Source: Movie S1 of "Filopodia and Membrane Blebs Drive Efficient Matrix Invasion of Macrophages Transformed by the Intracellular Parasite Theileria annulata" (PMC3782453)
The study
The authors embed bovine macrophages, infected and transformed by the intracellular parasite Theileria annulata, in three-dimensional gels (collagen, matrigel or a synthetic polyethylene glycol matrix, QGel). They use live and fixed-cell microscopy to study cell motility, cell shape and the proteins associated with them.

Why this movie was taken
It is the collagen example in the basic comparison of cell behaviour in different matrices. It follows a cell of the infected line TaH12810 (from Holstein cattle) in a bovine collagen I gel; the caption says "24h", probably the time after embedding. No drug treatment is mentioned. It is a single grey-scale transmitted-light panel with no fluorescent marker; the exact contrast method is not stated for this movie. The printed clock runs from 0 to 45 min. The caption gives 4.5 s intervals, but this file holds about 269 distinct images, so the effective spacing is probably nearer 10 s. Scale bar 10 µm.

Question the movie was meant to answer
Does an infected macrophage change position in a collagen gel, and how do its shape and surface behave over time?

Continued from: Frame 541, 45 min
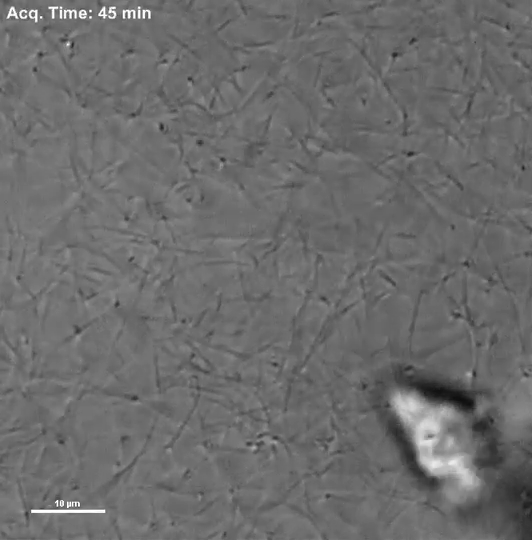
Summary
A Theileria-transformed macrophage migrates through collagen I by repeatedly extending rival protrusions, feeding cytoplasm into one and bringing up its rear, while pulling slightly on the surrounding fibrils. Ragged, branching fronts turning over within tens of seconds suggest actin assembly; rounder bulges may be blebs. The smooth, tapering rear fits actomyosin contraction, but none of these molecules was labelled.

From 0–6 min the cell polarised and probed, and its body moved only about 7 µm, partly through reshaping, without measurable pull on the gel. From 9–18 min it turned and stepped; a first lobe at 13 min collapsed, and a second from the same corner was followed by the body. From 18–27 min it switched between competing fronts; by 33 min one had become a new heading. At 34 min front and rear advanced together, and around 38 min the front surged about 7 µm in under a minute. Migration continued to 45 min with further side-to-side probing.

Fibrils began to shift toward the cell at 6–9 min. Between about 15 and 33 min those within 12 µm were drawn in by 0.15–0.2 µm on average, some by 0.5–1 µm, and they recoiled after the cell passed, leaving no visible track. This favours deformation of the cell combined with sustained but modest grip. The parasite could not be seen, so its contribution here remains untested.

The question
Yes: this infected macrophage changes position. Between 0 and 45 min its body moves roughly 68 µm in the image plane, several body lengths, averaging about 1.5 µm/min. The 00, 06, 18, 34 and 45 min frames show this clearly against distant fibrils that shift by less than about 0.5 µm, which excludes stage drift. Shape alternates between compact, conical, waisted and wedge-like forms. The surface almost continuously makes and withdraws ruffles, fingers and knobs, mostly at the front, while the rear is smoother. The movie answers the question clearly for one cell. It only partly identifies the mechanism, and without an uninfected control it cannot attribute motility to the parasite.

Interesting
1. The macrophage keeps a nearly straight overall course: despite local turns of about 40° its body stays within about 8 µm of one line over 68 µm, straying most near 27 min and then returning. This could reflect polarity memory, gel structure or attraction, perhaps toward the blurred object near its final position, possibly another cell. The straightness is fairly certain, its cause unknown. Tracking many cells, with and without imposed chemokine gradients, would test this.

2. The macrophage pulls collagen inward from all sides, yet single protrusions retract with little effect on this pull, and fibrils recoil once the rear has passed. The load is therefore probably carried by grips along the body or at retraction fibres rather than by each exploring tip. Other macrophages use an adhesive, proteolytic mode in stiff gels and an integrin- and protease-independent mode in porous ones (PMC6167950); elastic traction without a track fits neither simply. Confidence in the pull is high for 15–33 min and low later, when the cell leaves the focal layer; its molecular cause is unknown. Three-dimensional bead tracking with integrin, myosin or protease inhibition would test it.

3. Ring-like structures 2–3 µm across appear in the cell, and a cup-like ruffle closed near 9 min. Macropinocytosis could feed a proliferating host or recycle membrane. Confidence is low, since focus affects visibility. Fluorescent dextran uptake with membrane and schizont markers, with and without buparvaquone to kill the parasite, would test this.

